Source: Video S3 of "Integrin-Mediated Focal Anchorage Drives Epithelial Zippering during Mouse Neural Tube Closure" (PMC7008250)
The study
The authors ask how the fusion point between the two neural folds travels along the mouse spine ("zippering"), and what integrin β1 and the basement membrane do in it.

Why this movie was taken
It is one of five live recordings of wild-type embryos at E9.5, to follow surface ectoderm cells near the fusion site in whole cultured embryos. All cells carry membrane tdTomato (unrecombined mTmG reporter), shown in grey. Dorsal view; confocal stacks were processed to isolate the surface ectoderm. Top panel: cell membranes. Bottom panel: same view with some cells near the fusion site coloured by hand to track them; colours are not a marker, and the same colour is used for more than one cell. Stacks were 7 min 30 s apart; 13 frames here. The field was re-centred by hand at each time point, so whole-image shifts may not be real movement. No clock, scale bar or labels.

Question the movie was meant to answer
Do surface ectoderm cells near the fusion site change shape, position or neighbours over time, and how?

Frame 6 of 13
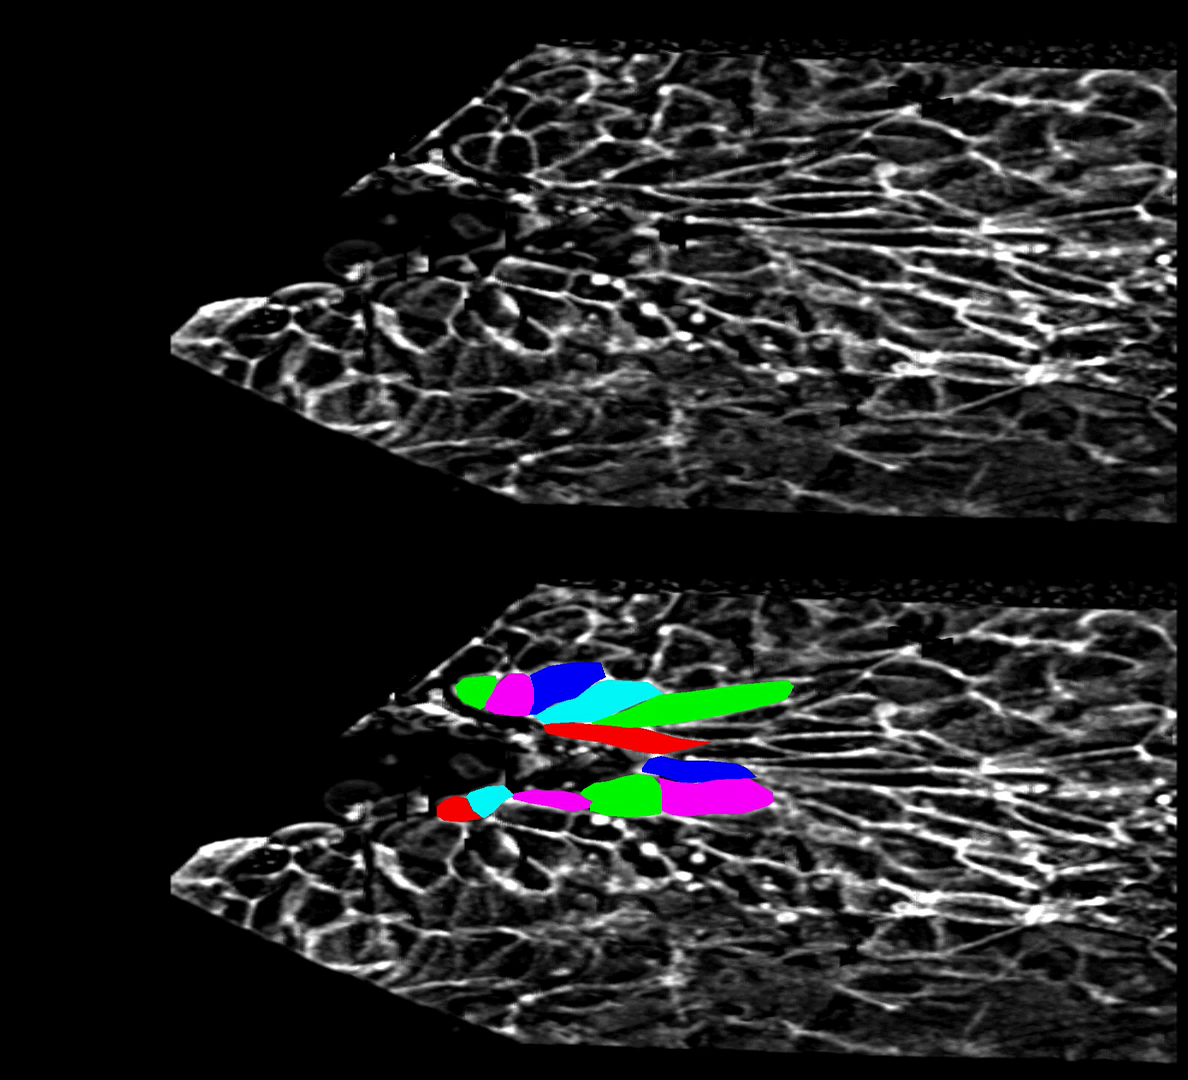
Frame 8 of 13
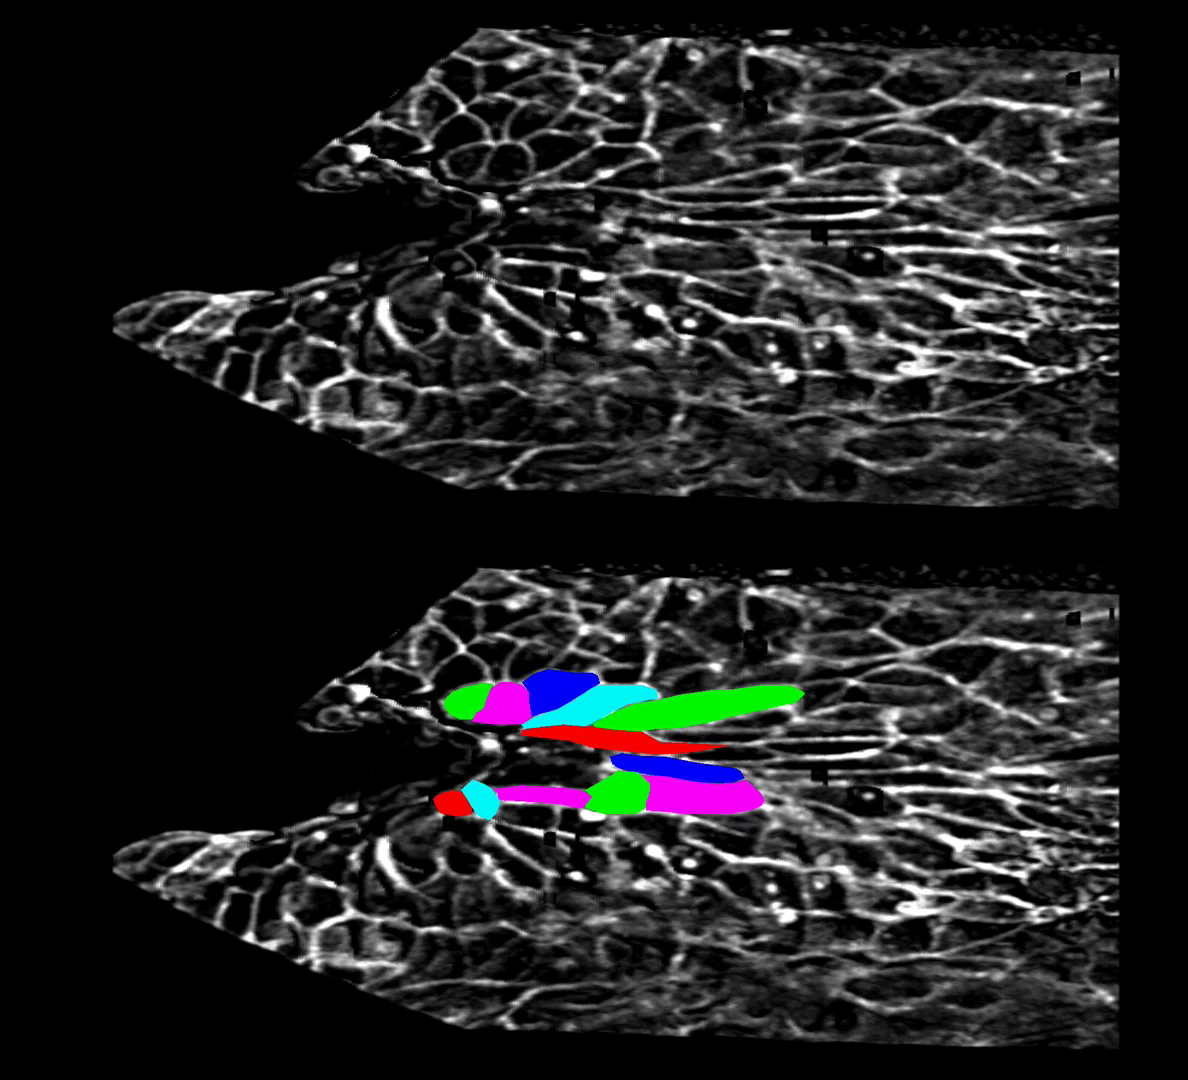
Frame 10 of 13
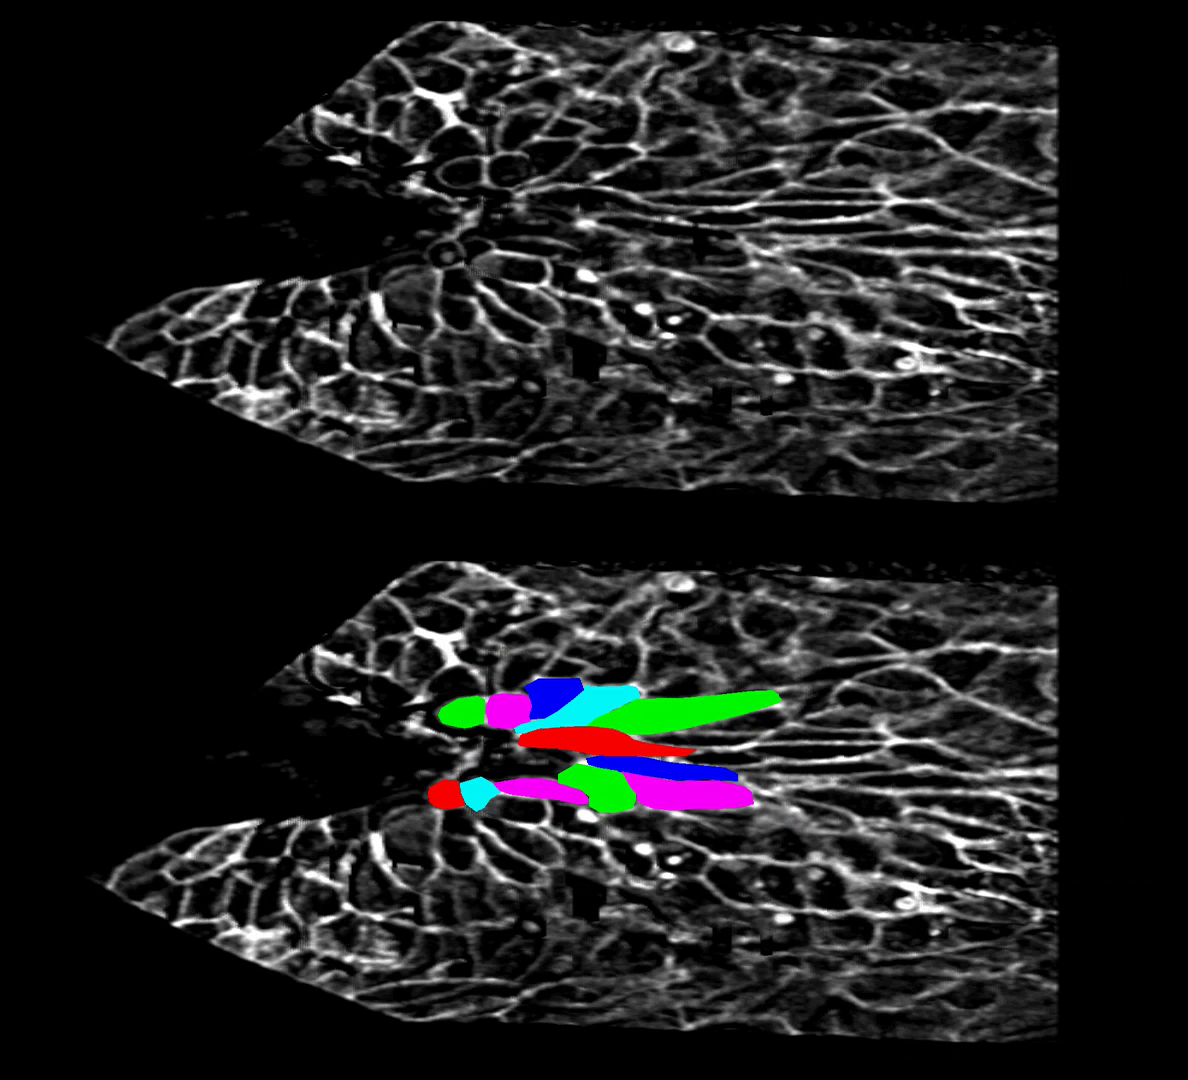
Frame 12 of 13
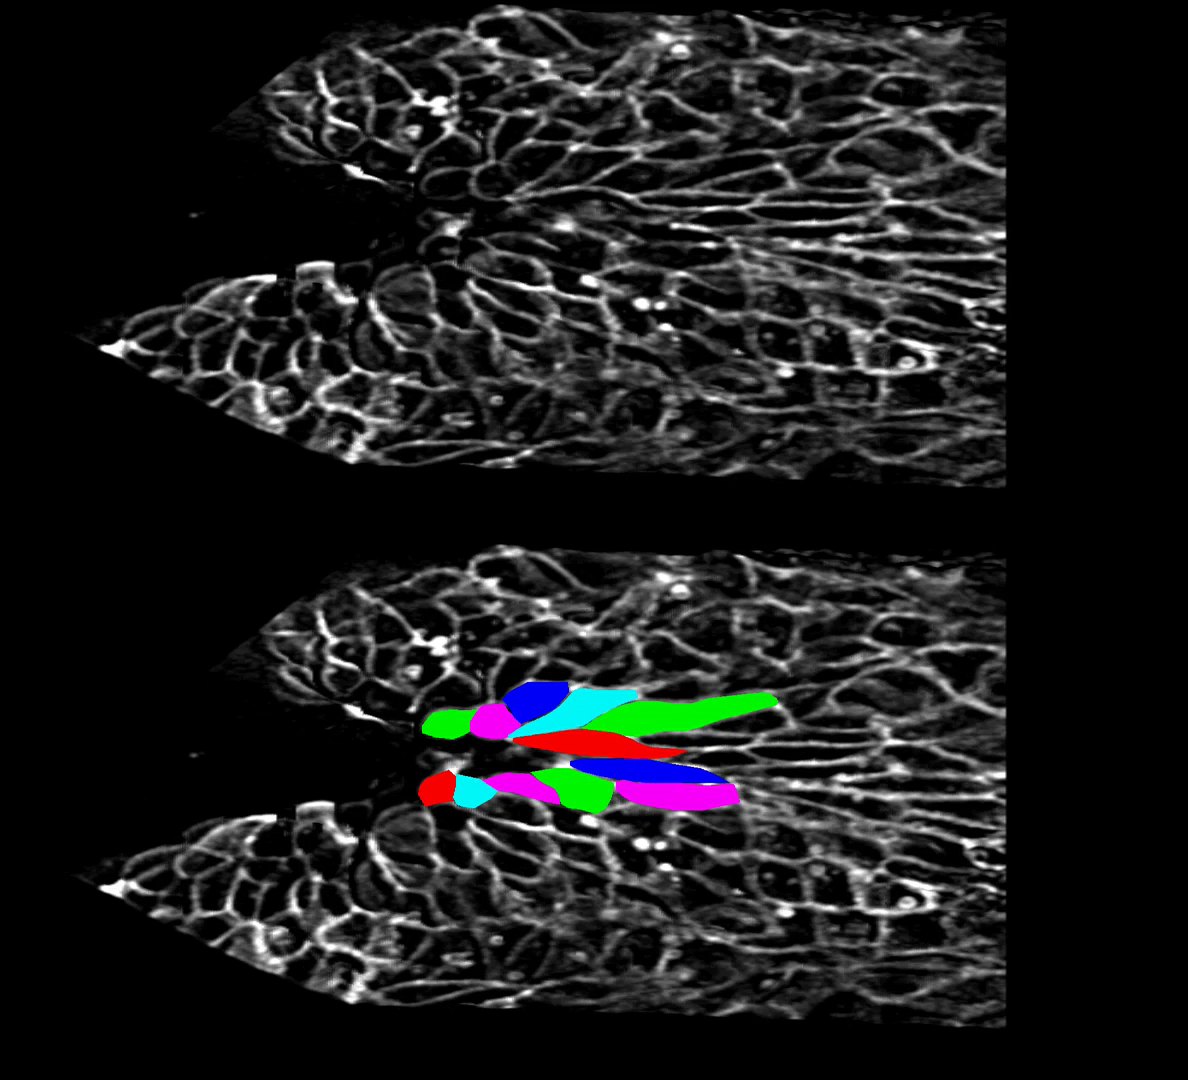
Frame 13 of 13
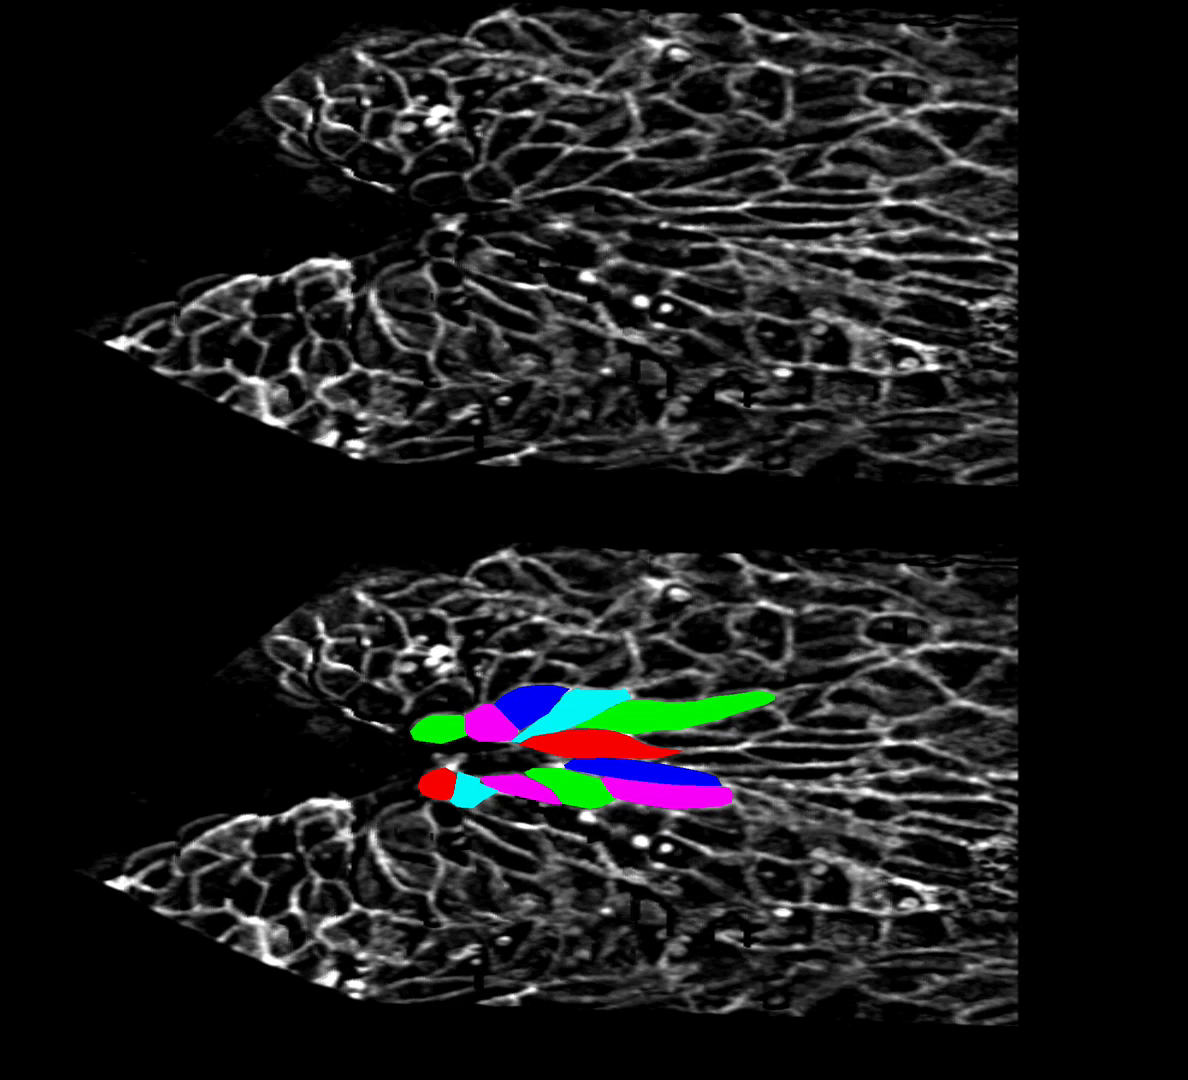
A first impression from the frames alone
A bright star-shaped membrane patch breaks into round bodies, possibly a dying or extruded cell. Seen: a thick, very bright branched patch stands out at a cell vertex in frame 10, is still star-shaped in frame 11, and appears as a cluster of separate round spots in frames 12-13. It is not obvious at the matching site in frames 8-9. Inference: a shrunken cell pulled in by its neighbours and then fragmenting would look like this and would remove area from the fold as it closes. Membrane label alone does not identify death; debris settling on the surface, a division remnant or a change of extracted depth are alternatives.

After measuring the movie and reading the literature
A bright star between cells turns into beads
In one mouse embryo, one bright star-shaped clump of membrane appeared where four skin-precursor cells meet beside the closing spine and then looked like a cluster of round beads; this resembles a dying cell falling apart, but neither death nor depth could be tested.

What could not be tested comes first. This movie has no death marker, no nuclear label and no depth, so whether a cell died, where the bright material lay, and when it arrived are open. Two checks went against the fuller story: no cell is seen shrinking beforehand, and fragments in neighbours are no commoner than in control areas.

The observation itself holds, as one event in one embryo. In frames 8-9 four surface cells meet at a thin-walled vertex. One interval (7.5 min) later a saturated star fills it, its arms running along the junctions. Near-saturated pixels in a tracked window rise from 12-13 to 402 while the membrane median is steady. The star persists in frame 11. In frames 12-13 its largest piece shrinks to 360 and 302 px and looks by eye like beads, though the count of pieces does not rise above frame 9. One hollow body lies within the left neighbour's outline from frame 11.

A junction-moulded star that turns to beads best fits a corpse lodged between cells (about 60%). Dying surface ectoderm cells are reported near the spinal fusion site by fixed TUNEL, and fragmenting apoptotic cells have been filmed in mouse hindbrain closure. Surface debris fits less well: in mmc7 a bright body remains single and compact, though it becomes lobed.

The stronger claim, that an ectoderm cell shrank out of the sheet here and removed area, is unlikely on this evidence (about 15%). All four surface neighbours persist in frame 10. A bright blob in frames 4-5 is probably at the same vertex, at the edge of the field. Because stacks were re-centred by hand in z and the surface layer was extracted afterwards, frame 10 may show an older corpse entering view. My tracking from frame 8 back to 7 (score 0.30) cannot settle this. Fold area was not measured.

The full sequence repeats in 0 of 4 other live movies. mmc5 has one star that compacts but does not bead, in patchy signal. The automatic scan of mmc7-9 missed bodies that are visible by eye, so absence there is weak. The authors' protocol warns of phototoxicity, so the cause of any death is open too.

The nearest opened paper, PMC6069860, has the same kind of event with a caspase sensor at the hindbrain. What remains new is one unproven spinal example. Cross-sections of the raw stacks from frames 3-13 would settle depth and onset; a caspase reporter would settle death.

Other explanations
1) Same corpse, already present at another depth and entering the extracted layer at frame 10: about 35%, counted within the 60%. FOR: earlier blob at probably the same vertex; z re-centred by hand each time point; field edge moves at 7-8 and 9-10. AGAINST: site covered in 8-9; the shape still changes at steady coverage (0.97-1.0) in frames 10-13. This rival meets part of the first reader's refutation criterion. 2) Surface debris: about 15%. FOR: no depth data; the mmc7 body also becomes lobed over time. AGAINST: mmc7 stays a single compact body with a dark halo and mmc8's stands above the edge, whereas this star follows junctions. 3) Living cell or phagocyte under the sheet, with or without cargo: about 12%. FOR: branched shape. AGAINST: beading. 4) Division remnant: about 4%; no furrow or daughter pair seen at the vertex. 5) Extraction, deconvolution or display artefact alone: about 9%; AGAINST: four consecutive frames, steady membrane median. Separate question of cause: light or culture damage cannot be excluded; the authors' protocol warns of phototoxicity and falling viability after a few hours, this movie spans 90 min, and mmc5 looks widely beaded late.

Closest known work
Nearest: PMC6069860 (opened, passages): live caspase-sensor imaging of mouse hindbrain neuropore closure, with apoptosis characterised by cell fragmentation and fragmented apoptotic bodies around the neuropore. Same: fragmenting cells in non-neural ectoderm by a closing neural tube. Differs: cranial, and with a death reporter that this movie lacks. PMC7008250 (opened): dying surface ectoderm cells near the spinal fusion site, fixed only. PMC13522565 (opened, passages): zebrafish surface epithelium and mouse trophectoderm engulf apoptotic targets; different tissue and stage. PMC7614165 (opened, passages): the authors' imaging protocol, with phototoxicity warning. PMC8085119: search result only, blastocyst. PMC2688898: tried, not in the open collection, unread. What is left as new: a live time course of one probable corpse in spinal surface ectoderm, n = 1.

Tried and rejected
Fragment spread into neighbours: Hessian spot detector not specific; island count within control range; dropped. mmc5 as a repeat: a star in frame 16 (284 px, solidity 0.75) is compact in 17-18 (116 px, 0.89-0.97), lost in 19 and later beside a ringed sphere; it never beads and lies in patchy signal, so not counted. Thick-object scan of mmc7-9: at the visible mmc7 body's site it gave 104-652 px in 11 of 17 frames and missed it in frames 3, 6, 9 and 17, where it is seen in zooms; it found the mmc8 edge body in 1 frame although visible in most; nothing in mmc9. Absence in those movies is therefore weak. Neighbour areas were not measured because boundaries in frame 13 are ambiguous. A check failed on a missing module.

